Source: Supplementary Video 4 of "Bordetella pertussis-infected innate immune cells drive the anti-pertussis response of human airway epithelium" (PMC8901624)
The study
The authors grow primary human bronchial/tracheal epithelial cells on porous inserts with the upper surface exposed to air for 6-8 weeks, giving a layered culture with ciliated and mucus-producing cells. They add live B. pertussis, the whooping cough bacterium, and examine barrier function, transport over the surface, gene expression and secreted immune factors.

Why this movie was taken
To look at the cilia of an infected culture. The culture had been exposed for 22 h to B. pertussis strain Bp1 at 100 bacteria per cell seeded. A matching movie of an uninfected (mock) culture exists but is not shown here. Single panel, brightfield channel, greyscale, with no fluorescent marker. The printed clock runs from 0 to 8.006 s over 149 frames, about 0.05 s apart. Scale bar 100 µm. The labels do not mark individual cilia, cells or bacteria.

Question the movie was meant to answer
Is there any ciliary movement in the infected culture and, if so, where in the field and of what kind?

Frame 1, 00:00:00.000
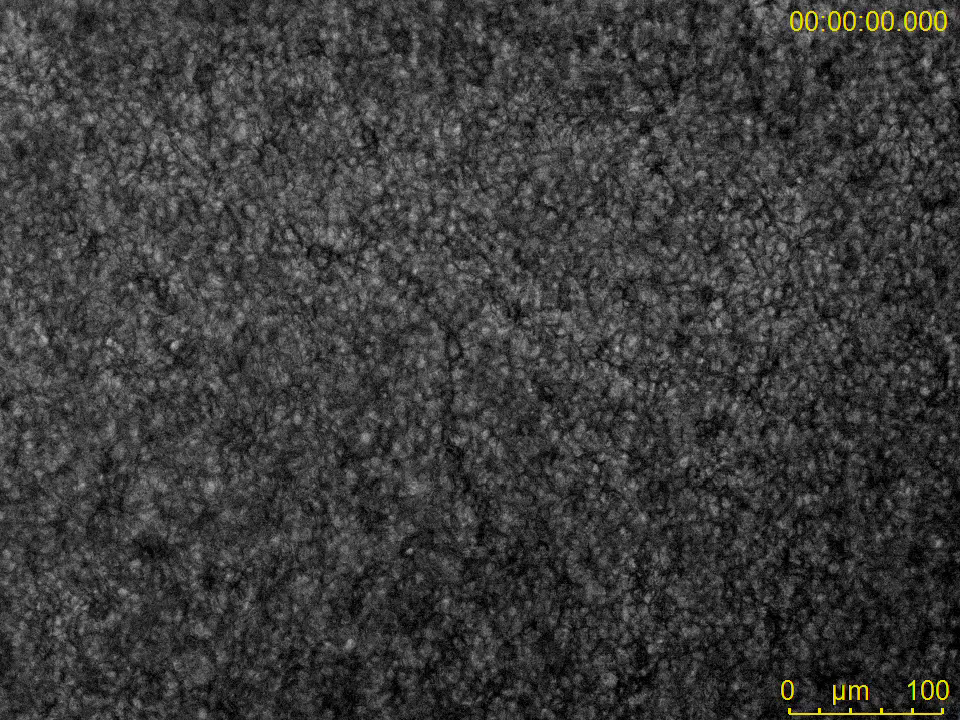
This is a human bronchial epithelium rebuilt in layers. Basal cells sit on the porous support, and ciliated and mucus-producing cells face the air. Each ciliated cell carries a couple of hundred motile cilia, in which ATP-driven dynein arms slide microtubules past each other to make the cilia bend. In healthy airway they beat roughly 10 times per second, and neighbours coordinate to push mucus along. B. pertussis is known for attaching to ciliated cells. In hamster trachea its tracheal cytotoxin was reported to stop beating; in a human airway model, toxin with endotoxin left the average beat rate unchanged at 24 h but fewer cilia were beating, and cells were extruded (PMC7873972). The movie asks whether any beating survives 22 h of infection, and whether it is widespread or confined to patches.

At this moment the epithelium still looks like a continuous, tightly packed sheet. Rounded profiles several micrometres across, plausibly cell tops, fill the field, and no large hole or detached area is evident. The darker seams and patches are probably unevenness in the thick layer, though small defects can't be excluded. Cilia and bacteria are too fine to resolve here, so this frame cannot show which cells are ciliated or infected. Beating must be read from rapid, local, repeated flicker. At about 18 frames per second its presence can be detected, but rhythms above about 9 per second would appear at a false, slower rate.

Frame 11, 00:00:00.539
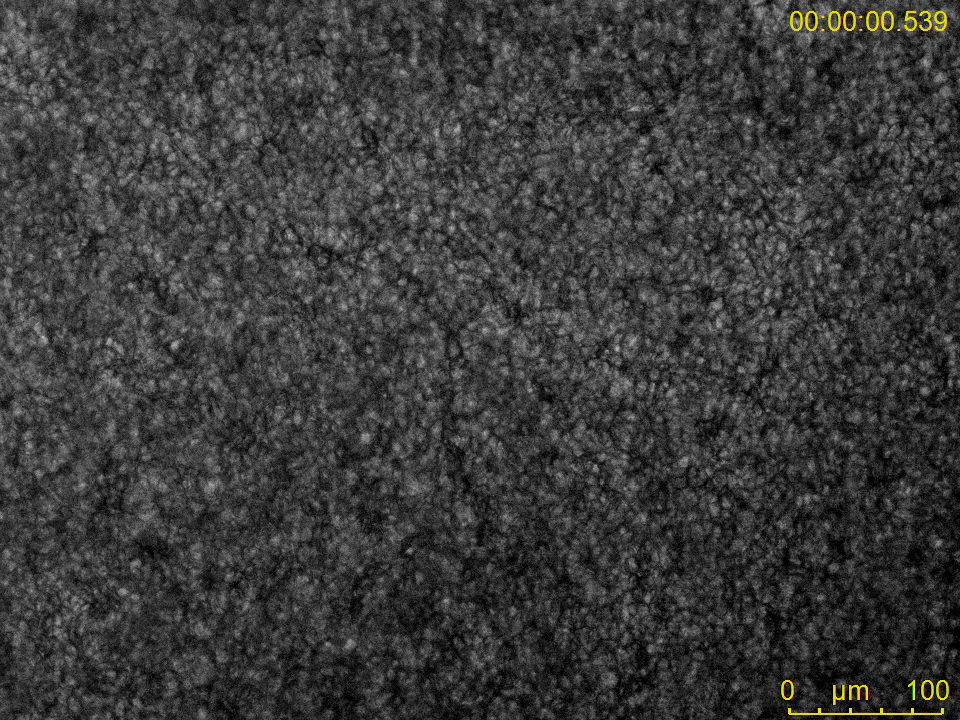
The epithelium shows no clear ciliary beating over this half second. Healthy airway cilia would complete about five strokes in that time, and a strongly beating patch should make the light over its cells flicker repeatedly. Here the cell tops and the darker seams between them keep their positions and arrangement. The fine brightness changes are weak and scattered, and no group of cells stands out from the frame-to-frame noise. Nothing is seen being carried across the surface either, so there is no sign of mucus transport, though there may be no visible particles to carry.

Many cilia may therefore be stopped or beating too weakly to see, which would fit the ciliostasis known from other *B. pertussis* models. Sparse cilia, or cilia out of focus, would look similar, so infection cannot yet be named as the cause. Undersampling could disguise the rhythm of fast beats, but is unlikely to freeze a whole field of independently beating cells. Small active patches remain possible.

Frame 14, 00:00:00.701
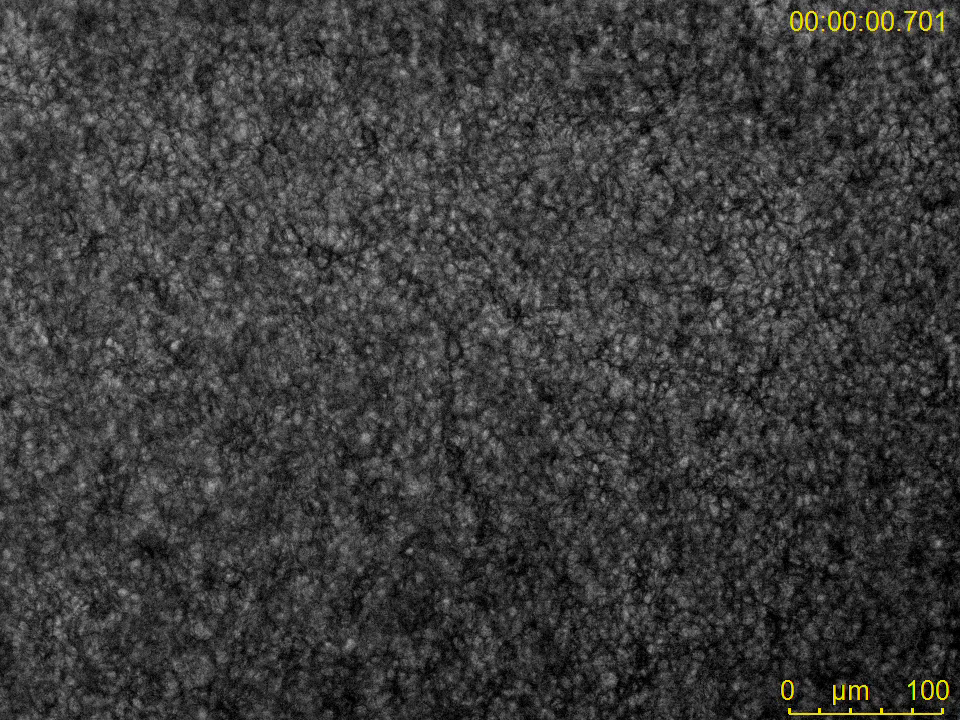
The epithelium still shows no recognisable ciliary beating over these 0.16 s. A cilium working near 10 beats per second would complete about one and a half strokes, and pictures taken about 0.05 s apart would catch it near opposite ends of its swing. Active cells should therefore alternate strongly in brightness. Instead, the cell tops and the dark seams between them hold their places, and the faint grain varies without picking out any cell or cluster.

This weakens undersampling as an explanation, since only beats close to the frame rate, about 18 per second, would look frozen, and that is unusually fast for human airway cilia. Stopped, missing, weakly moving or out-of-focus cilia all remain possible. The interval is too short to exclude slow or intermittent twitching, such as partly impaired cilia might show. The sheet also stays intact at this scale, so any loss of beating here comes without obvious shedding of cells in this interval.

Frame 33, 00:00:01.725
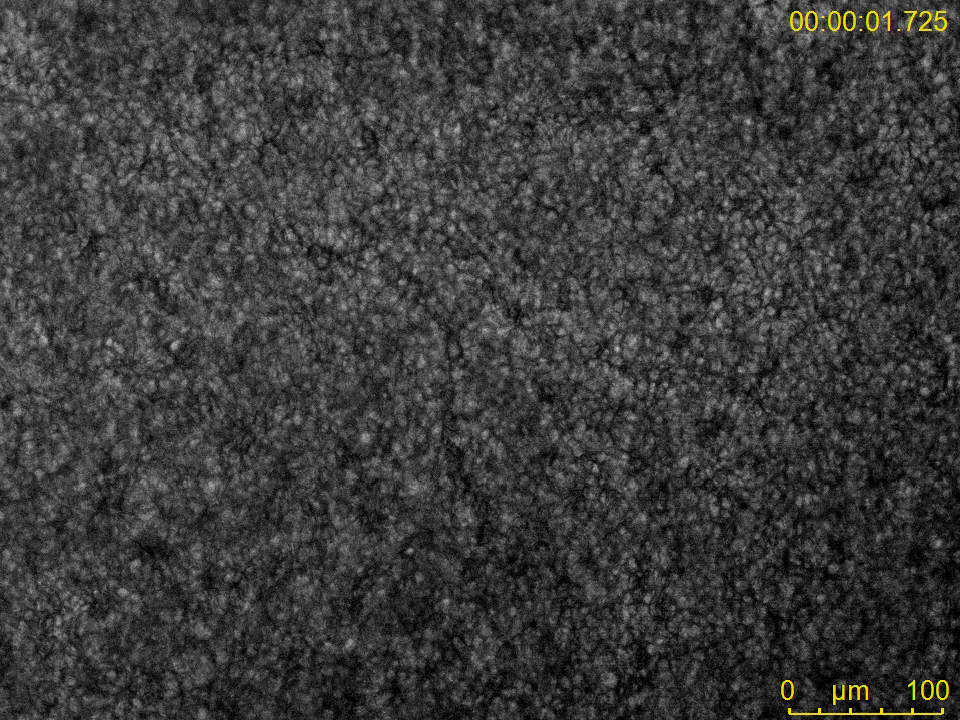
The epithelium still shows no widespread or coordinated beating over this further second, time for about ten healthy strokes. The cell tops and the dark seams between them keep their places, and the remaining variation is faint grain without a repeating pattern. This longer view also makes slow, large sweeps or strong intermittent twitching across the sheet less likely. Nothing is visibly carried over the surface.

One short bright streak, a cell or two wide, stands out beside a dark gap. It is worth watching because a few cells with working cilia could betray themselves at such a bright edge, but its brightness varies no more than the grain over other cells, so it is probably a fixed refractile feature.

If dynein-driven bending persists, it is probably weak or confined to isolated cells, too few to move mucus. The intact sheet would fit cilia failing before cells detach, but sparse ciliation or poor focus remains possible.

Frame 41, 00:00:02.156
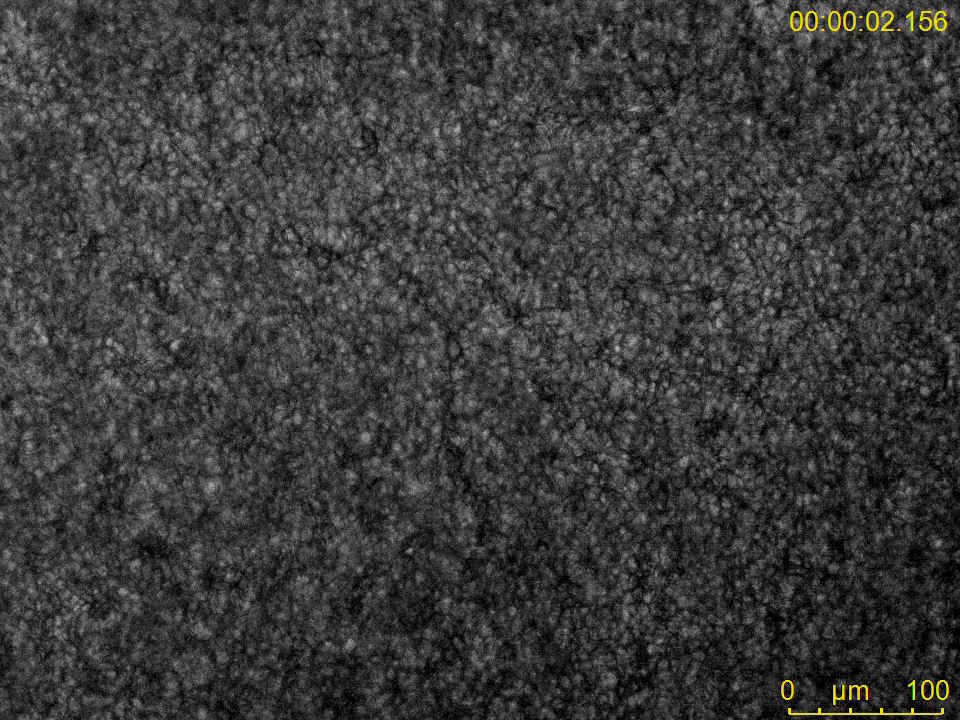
The epithelium did not visibly change over these 0.43 s, long enough for about four healthy ciliary strokes. Cell tops and the dark seams between them keep their arrangement, and even where brightness varies most, the variation is faint grain, with no group of cells flickering as a unit. Nothing is visibly carried over the surface.

The candidate spot beside the dark gap still shows its short bright streak in the same place, without a readable rhythm. That makes it less convincing as beating: a fixed refractile feature, such as a cell edge or a bit of mucus, could look the same, though weak twitching by a few cilia remains possible.

The persistent quiet argues against a brief pause shared across the field. It fits lasting ciliostasis, but also sparse or out-of-focus cilia, which this view cannot separate.

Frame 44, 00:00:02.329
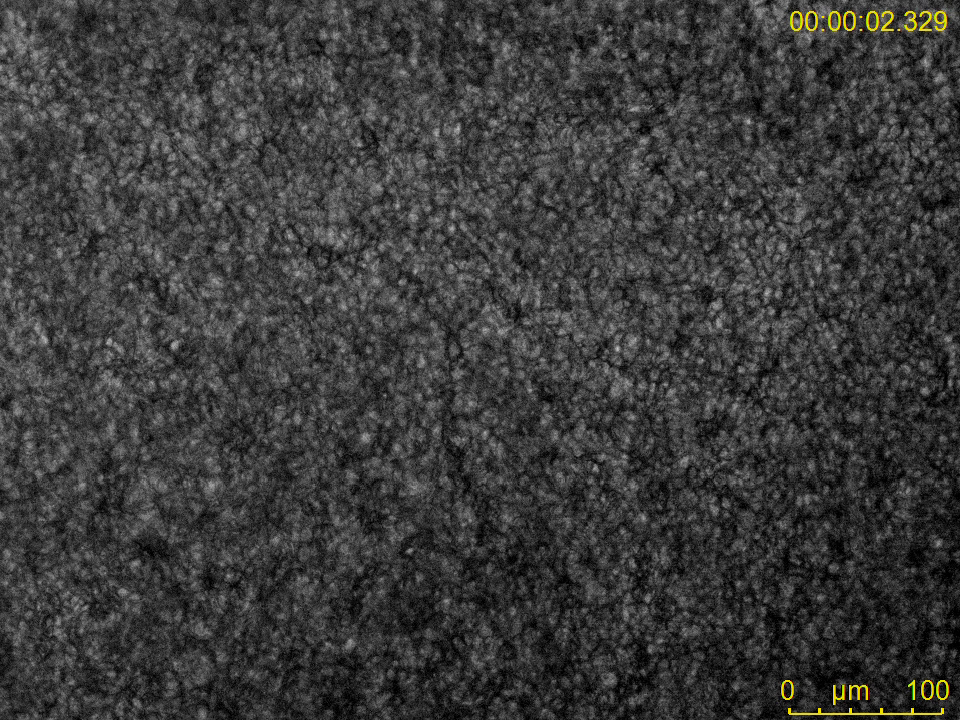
The epithelium did not visibly change over these 0.17 s, time for nearly two healthy strokes. Cell tops and dark seams hold their arrangement, including in the brighter cluster of rounded cells where variation is greatest, and no group of cells alternates in brightness. If the cilia there were driving strokes together, the cluster should flicker as a unit; the changes look like grain instead.

The streak beside the dark gap persists with only slight changes in strength, still favouring a fixed refractile feature over a beating tuft. A narrow light-and-dark feature at the field's edge also varies a little, but no more convincingly, so it is at most a second place to watch for weak twitching.

The continuing quiet adds little new, but it is consistent with dynein-driven beating being absent or too weak to detect across most of this area. It does not show whether cilia are stopped, missing or out of focus.

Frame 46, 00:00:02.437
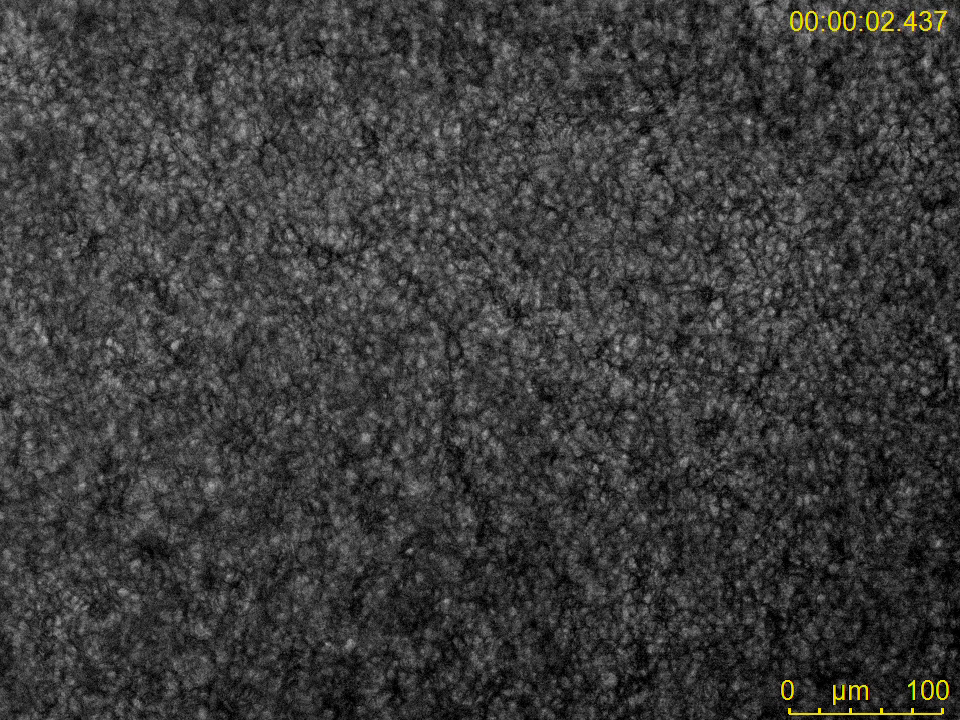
The epithelium did not visibly change over these 0.11 s, about one full stroke of a healthy cilium. A cell beating near 10 times per second would look alike at the start and end but different halfway through, and no cell or group shows that reversal. Cell tops and dark seams keep their arrangement throughout.

The strongest variation now lies over a different, equally stationary group of cells. Working cilia are anchored to their cells and should keep flickering in the same place, so this wandering favours noise over beating. The streak beside the dark gap stays put with at most a slight change in strength, so it remains an unconvincing candidate for weak twitching.

If any dynein-driven bending continues here, it is too weak or too local to detect. Stopped cilia would fit, as would lost, sparse or out-of-focus ones; this interval cannot separate them.

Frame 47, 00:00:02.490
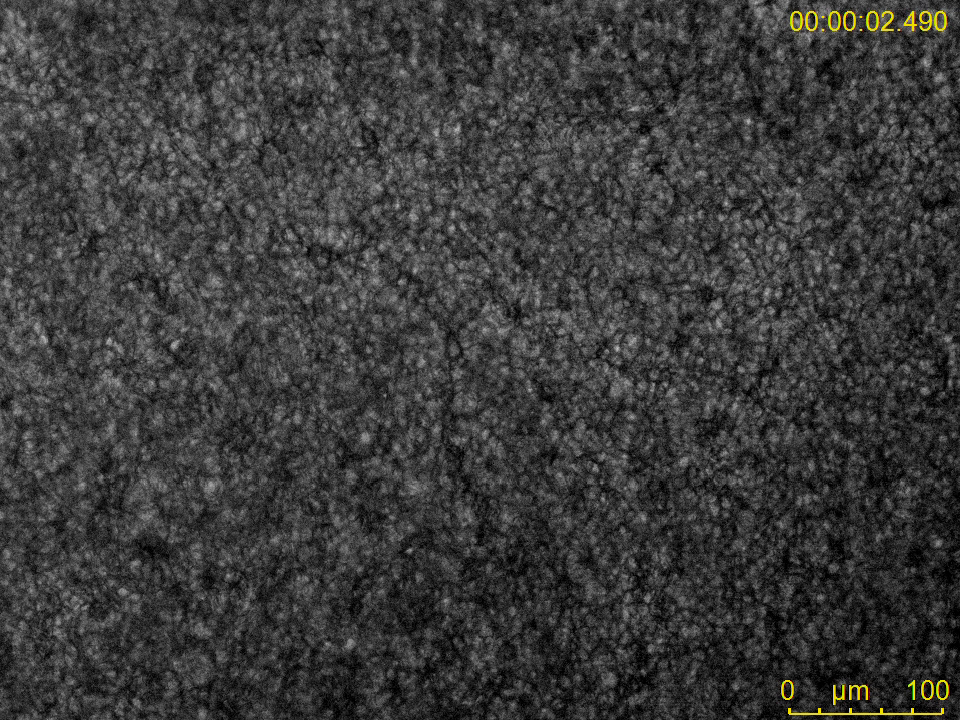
The epithelium did not visibly change over these 0.05 s, about half a healthy ciliary stroke. That is a telling gap for cilia beating near 10 times per second, because they would be caught near opposite ends of their swing. The area of greatest variation still shows the same cell tops and dark seams, overlaid with scattered grain, and no cluster reverses in brightness.

The streak beside the dark gap and the narrow light-and-dark feature at the field's edge stay in place, and their small differences are no larger than the grain elsewhere. A single pair of frames therefore gives no support for cilia still bending at either site, and a fixed refractile feature remains the simpler reading. Any surviving dynein-driven motion would have to be weak or isolated, probably too sparse to move mucus.

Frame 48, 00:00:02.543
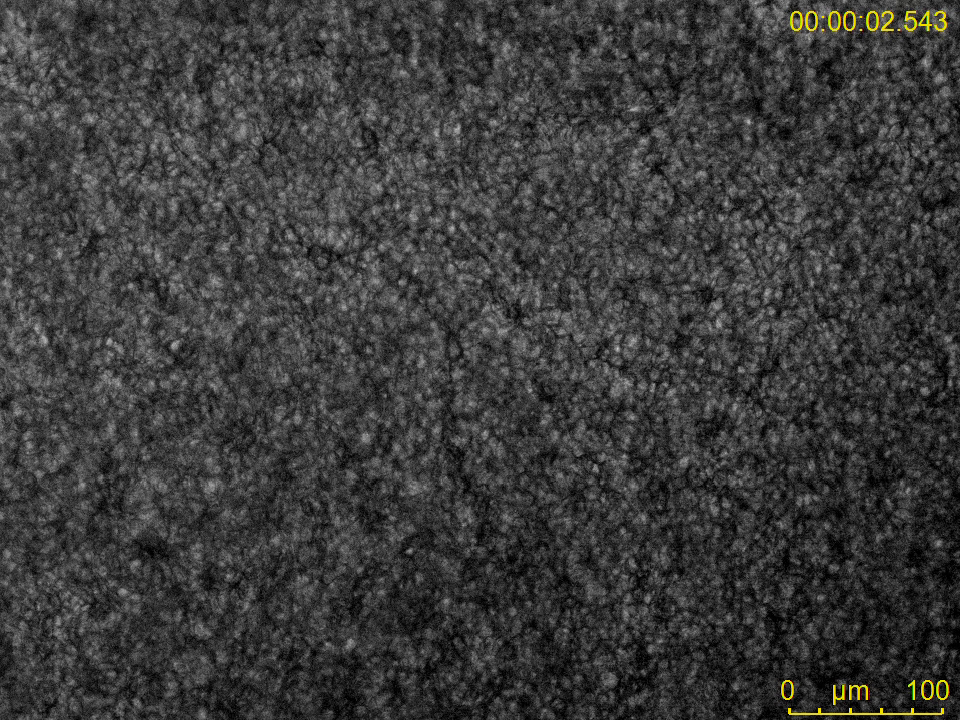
The epithelium did not visibly change over these 0.05 s, again about half a healthy ciliary stroke. The rounded cell tops and dark seams keep their places, and the remaining variation is fine grain, with no cluster reversing its brightness as a beating patch should. Two half-stroke intervals in a row without such a reversal make coordinated beating near 10 times per second still less likely here.

The narrow light-and-dark feature at the field's edge stays anchored, and its bright bar and dark border change no more than the grain does over other cells, with no return stroke or rhythm. It is no better a candidate for surviving cilia than its surroundings. Whether the quiet cells have stopped cilia, or few cilia in focus, remains unresolved.

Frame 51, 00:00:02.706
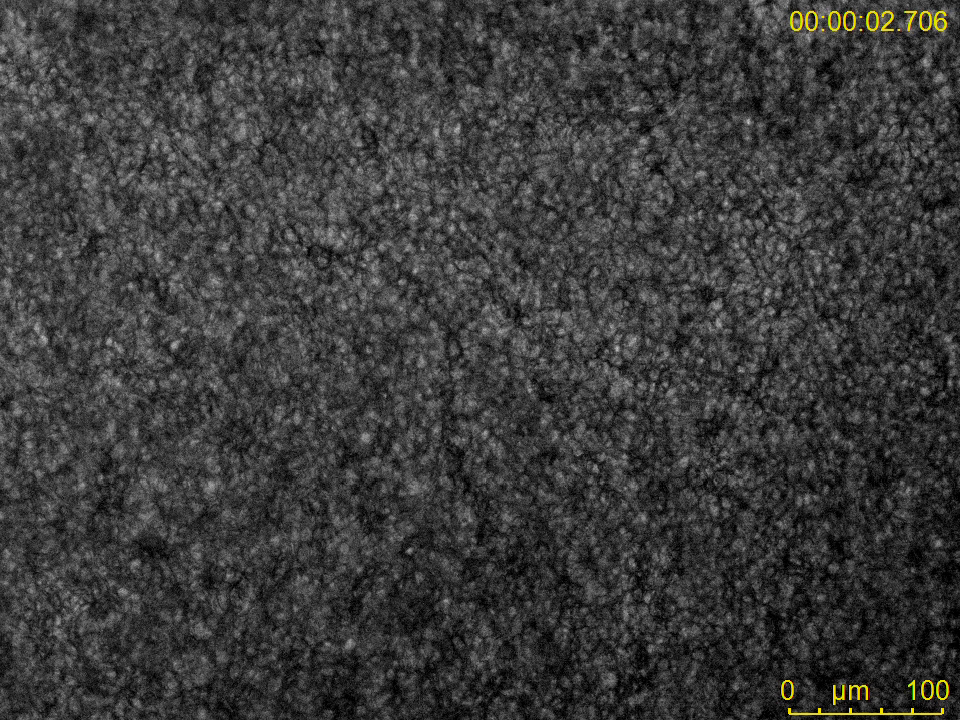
The epithelium did not visibly change over these 0.16 s, long enough for about one and a half healthy ciliary strokes. Cell tops and dark seams keep their arrangement throughout, and where variation is greatest, faint grain comes and goes without any cell or cluster alternating in brightness. Cells driving regular dynein-powered strokes near 10 per second should have alternated from one picture to the next.

The candidate sites gain no support. The streak beside the dark gap stays in place, and the narrow feature at the field's edge looks much the same at the start and end. Fixed refractile structures seen through noise explain both.

The sheet stays intact and nothing is visibly carried over it. Stopped cilia still fit, as do lost, sparse or out-of-focus ones.

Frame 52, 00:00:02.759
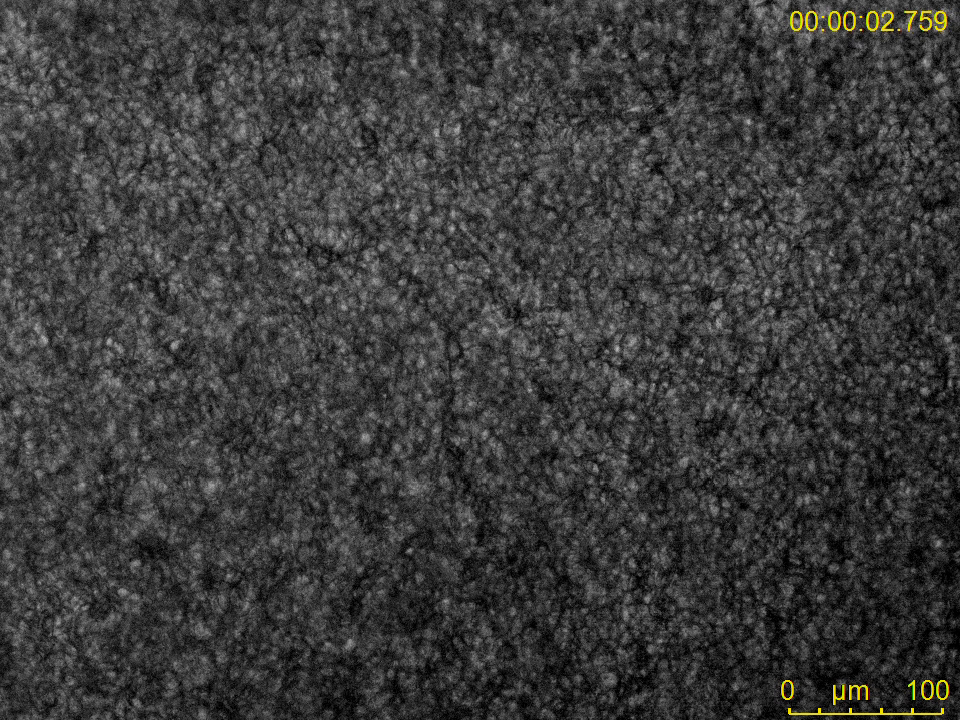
The epithelium did not visibly change over these 0.05 s, about half a healthy ciliary stroke. The same cell tops border the same dark seams, the seams keep the same contrast, and no cell or cluster reverses its brightness as a tuft of beating cilia might. The grain over them changes with each picture, which is image noise and not dynein-driven bending.

The streak beside the dark gap and the bar at the field's edge stay in place without a readable rhythm, so neither site gains real support as surviving beating.

The exposure time is unknown, and a long exposure would blur fast strokes and weaken their flicker. It is unlikely to hide them altogether, because in the study's uninfected culture, filmed at the same rate, many cells flicker about 5-8 times per second. Stopped cilia still fit, but weak, sparse or out-of-focus cilia are not excluded.

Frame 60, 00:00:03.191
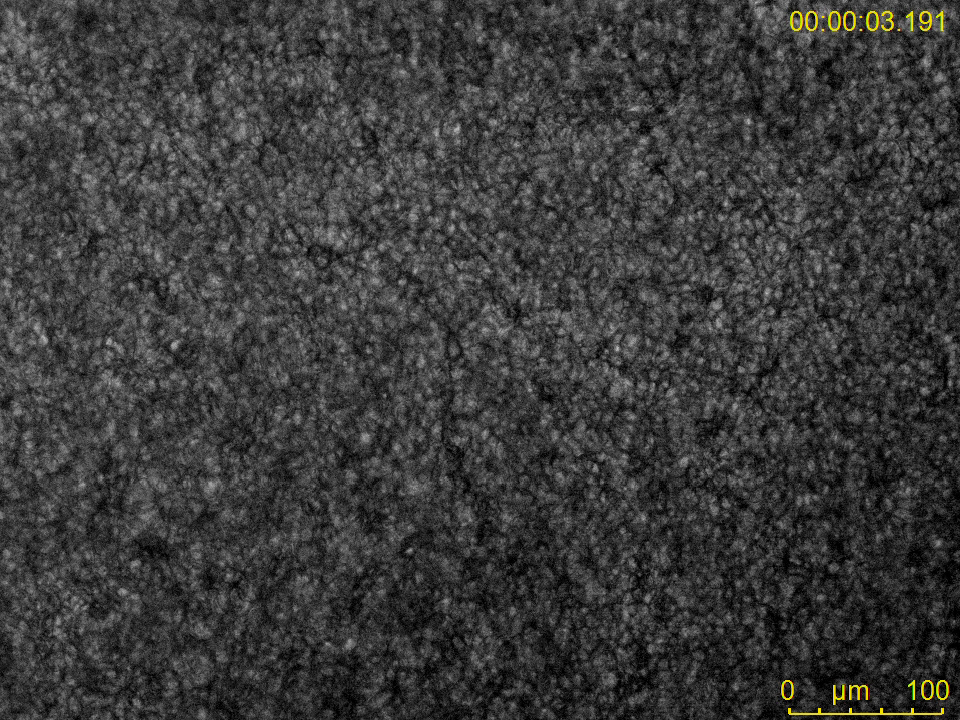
The epithelium did not visibly change over these 0.43 s, about four strokes of a healthy cilium or one stroke at a slowed 2-3 per second. Slowed beating would be easier to catch here than normal beating, because even a long exposure would not blur it away. Yet the cell tops and dark seams hold their places, and no cell or cluster swings gradually in brightness and back. Impaired cilia still making broad, slow strokes are therefore unlikely over most of the field, although small-amplitude twitching could stay below the grain.

The streak beside the dark gap brightens and fades slightly without a rhythm and stays in place, so it still reads best as a fixed refractile feature. The edge feature also keeps its position, with only slight contrast changes.

The quiet fits cilia that have stopped rather than merely slowed, but lost, sparse or out-of-focus cilia would look the same. The sheet remains intact, with nothing visibly carried across it.

